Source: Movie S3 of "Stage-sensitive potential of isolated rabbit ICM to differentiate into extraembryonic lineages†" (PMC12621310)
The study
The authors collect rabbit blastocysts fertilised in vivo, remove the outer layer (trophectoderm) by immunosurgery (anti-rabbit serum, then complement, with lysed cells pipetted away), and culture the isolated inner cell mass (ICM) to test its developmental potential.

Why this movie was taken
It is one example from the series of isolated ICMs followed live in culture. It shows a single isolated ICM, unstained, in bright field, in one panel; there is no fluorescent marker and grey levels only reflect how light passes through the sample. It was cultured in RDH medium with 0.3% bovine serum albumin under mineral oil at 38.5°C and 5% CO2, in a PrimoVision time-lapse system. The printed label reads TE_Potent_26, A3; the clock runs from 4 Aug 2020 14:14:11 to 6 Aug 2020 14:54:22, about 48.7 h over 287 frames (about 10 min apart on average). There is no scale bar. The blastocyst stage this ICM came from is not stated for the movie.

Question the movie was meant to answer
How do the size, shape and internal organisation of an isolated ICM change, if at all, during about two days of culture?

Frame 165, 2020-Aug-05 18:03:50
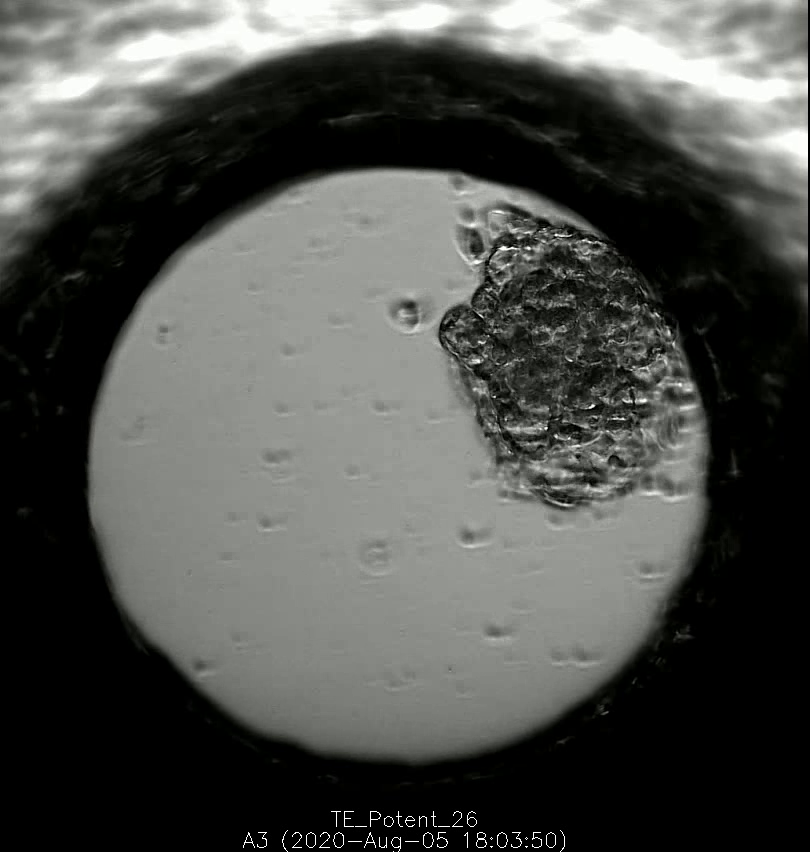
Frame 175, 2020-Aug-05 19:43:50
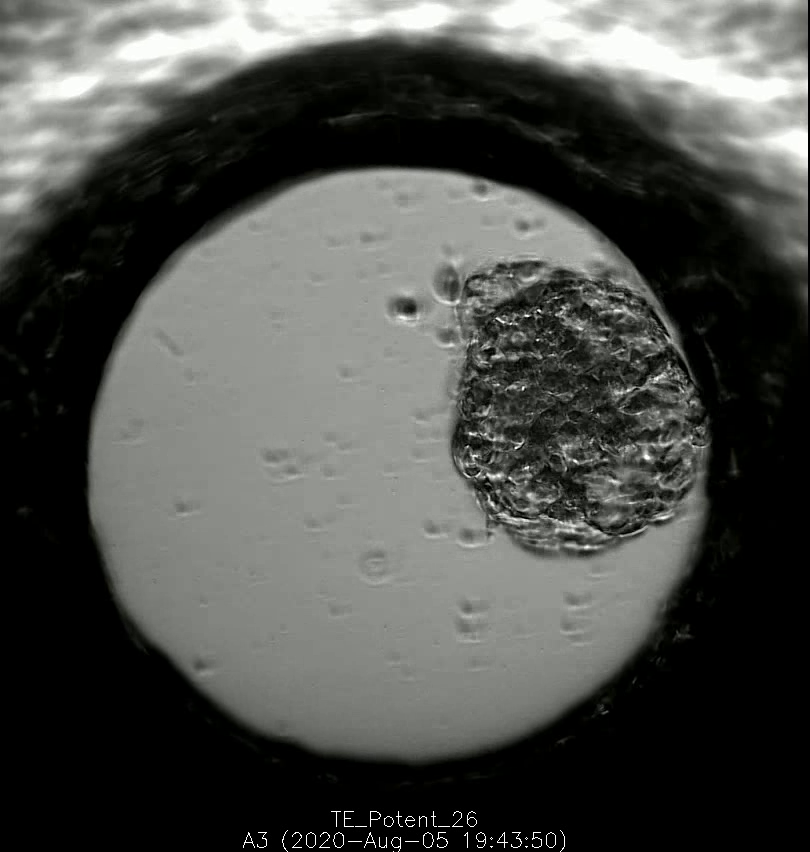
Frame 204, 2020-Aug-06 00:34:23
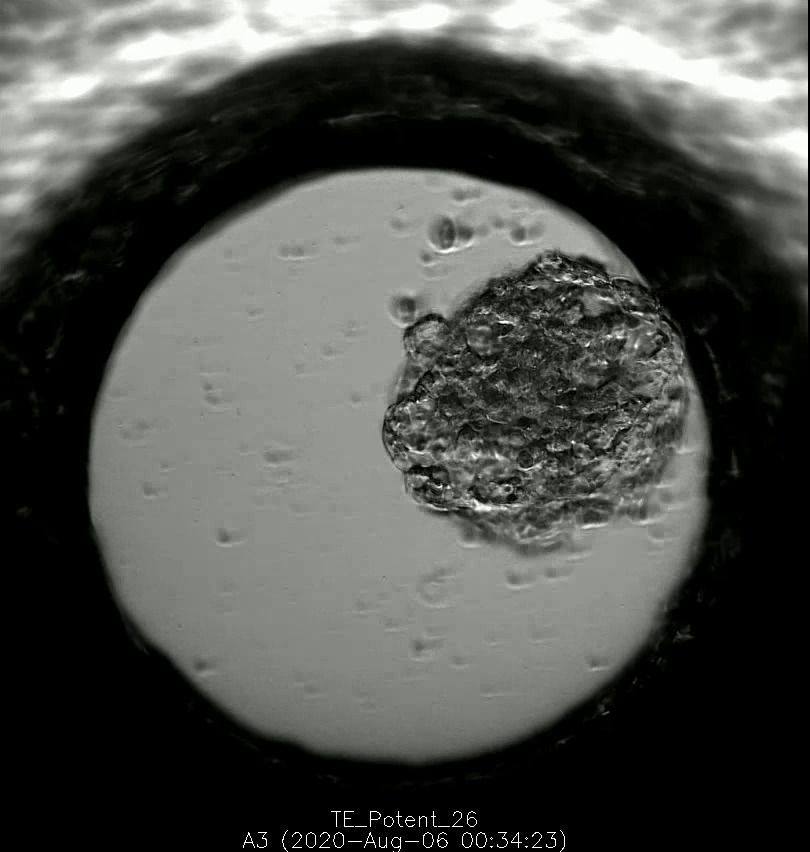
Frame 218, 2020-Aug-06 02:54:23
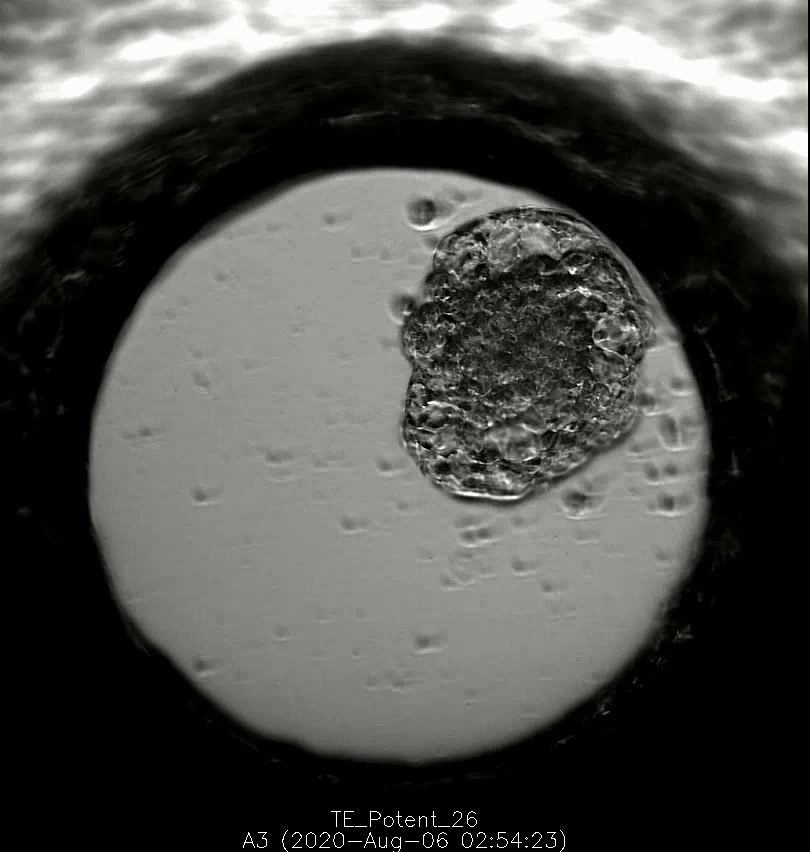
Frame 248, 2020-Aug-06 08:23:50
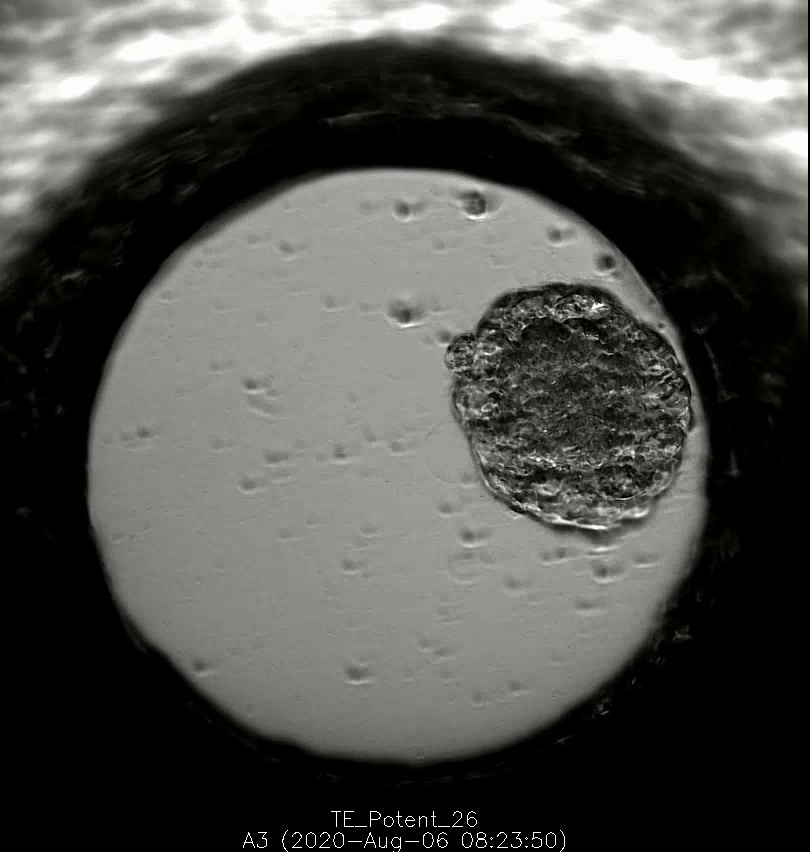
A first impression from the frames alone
Fluid gathers as a compartmented ring around the core rather than as one eccentric cavity. Seen: pale spaces surround roughly three-quarters of the core by 00:34. After a contraction they encircle most of it again by 02:54, with a thin-walled dome at the upper pole and a vesicle on the wall side. Known: in a normal blastocyst small lumens coarsen into one cavity, with the ICM pressed to one side. Inferred: every surface of the ICM was exposed, so an outer layer may form all round and trap fluid everywhere, with no privileged attachment site to break symmetry. Failed coarsening, because adhesions to the core keep pockets apart, is a second reading. Swollen or dying cells are a third.

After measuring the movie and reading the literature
Fluid ring around an isolated rabbit cell mass
In the one isolated rabbit inner cell mass filmed here, pale bubble-like spaces gather around a dense core instead of forming one off-centre cavity; the authors already report this as their "type B halo", seen mostly when the cells come from later embryos.

Not testable here: whether the pale spaces are fluid outside cells, whether they connect, and what the outer cells are. The film is one ICM in one unstained plane.

Seen. In frames 194-221 pale, thin-walled units lie round most of a dark core, with an upper dome and a wall-side vesicle at frame 218. About 0.71 of rim sectors exceed their own early baseline, against 0.12 in frames 1-40. The core is near the centre in the frames tested within that window, offset 0.08-0.16 of a radius, against 0.28-0.38 for the eccentric cavity of Movie S1. Area fell 23% between frames 209 and 211 and recovered, and the ring narrowed without vanishing. The ring builds from about frame 105 and lasts to the end.

Against a tidy ring: oblique shading makes coverage approximate; one version of the coverage measure failed to separate the ring from an eccentric cavity; and at frames 140 and 229 the pale zone is nearly as one-sided as in Movie S1. Single pockets change place within a few frames, so "compartmented" describes a passing appearance.

The finding is the authors' own. They call this movie a type B halo, show it in Figure 5C, and count it: 0 of 23 stage V ICMs, 8 of 8 stage IX, and 31 of 98 ICMs at 48 h. On average the outer cells of type B are SOX17-positive and CDX2-negative, though at least one individual lacked SOX17 outside. A primitive-endoderm-like shell with fluid beneath it is therefore the best reading, inferred for this individual.

The reader's cause is only partly right. A layer all round fits. Exposure of all surfaces is not sufficient: the one type A movie, equally exposed, went from several spaces to one cavity, and so did all 23 stage V ICMs end with a blastocyst-like cavity. Stage of origin tracks the outcome; the mechanism is untested. Intact embryos also pass through a partial ring, which the authors outline in Figure 1B. Retained tethers could slow merging, but none is resolved in this film.

The nearest outside paper opened describes late mouse ICMs covered by primitive endoderm, 12 of 32 with a cavity and 6 of 32 with two endoderm layers separated by one.

What is left is small: short-lived pockets and contractions in one ICM, and a halo-like still at 24:00 in Figure 5C beside text saying type B was not seen after 24 h. Membrane stacks and dye in one pocket would settle connection.

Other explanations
1. Failed or delayed coarsening through tethers between core and shell: about 0.25 as a contribution. For: many pale units persist as a population to the end; bridges exist in intact embryos (Figure S2; S1). Against: pockets change place within a few frames, no tether is resolved in S3, connection untested; the type B section in Figure 5C shows a fairly open gap.
2. Swollen or dying surface cells, or intracellular vacuoles: about 0.1 as the whole account, likely a part. For: debris and clear blebs at frames 144-158; short-lived rounded units. Against: area rises about threefold and the rim recovers after contraction.
3. Optical thinning at the edge of a sphere: about 0.05 alone. Against: low coverage in frames 1-40 and distinct walls. For: it and shading inflate the numbers.
4. Eccentric cavity seen end-on: about 0.05. Against: core central at tested frames in 204-221 although the mass moves. For: unevenness at frames 140 and 229.

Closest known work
PMC12621310 (source, opened): same phenomenon and movie. Left over: short-lived pockets and contraction in one ICM.
PMC5680175 (opened), nearest outside work: isolated mouse ICMs. E3.5 ICMs form surface primitive endoderm without trophectoderm; of 32 E4.5 ICMs after 24 h, 14 had a monolayer, 12 a monolayer plus cavity, 6 two endoderm layers separated by a cavity. Same change of fate with an endoderm cover; differs in species and is not called a halo. The source says no halo was seen in mouse, citing another paper.
PMC8445475 (opened, passages): theory of lumens coarsening to one cavity; no isolated ICM.
PMC10656516, PMC3994041 (abstract openings only): vesicle microlumens; embryoid bodies with an outer primitive endoderm layer.

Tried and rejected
First segmentation took the whole well. Second had a background fringe and a coverage threshold set by shading; its coverage values are discarded. A full-resolution run gave no output. Redone at half size with per-sector baseline. Otsu sector cover did not discriminate, and core offset is unusable in early shaded frames. S2 was judged by eye only, with no matched metric. Exposure alone as cause rejected. Stable compartments not supported on consecutive frames.

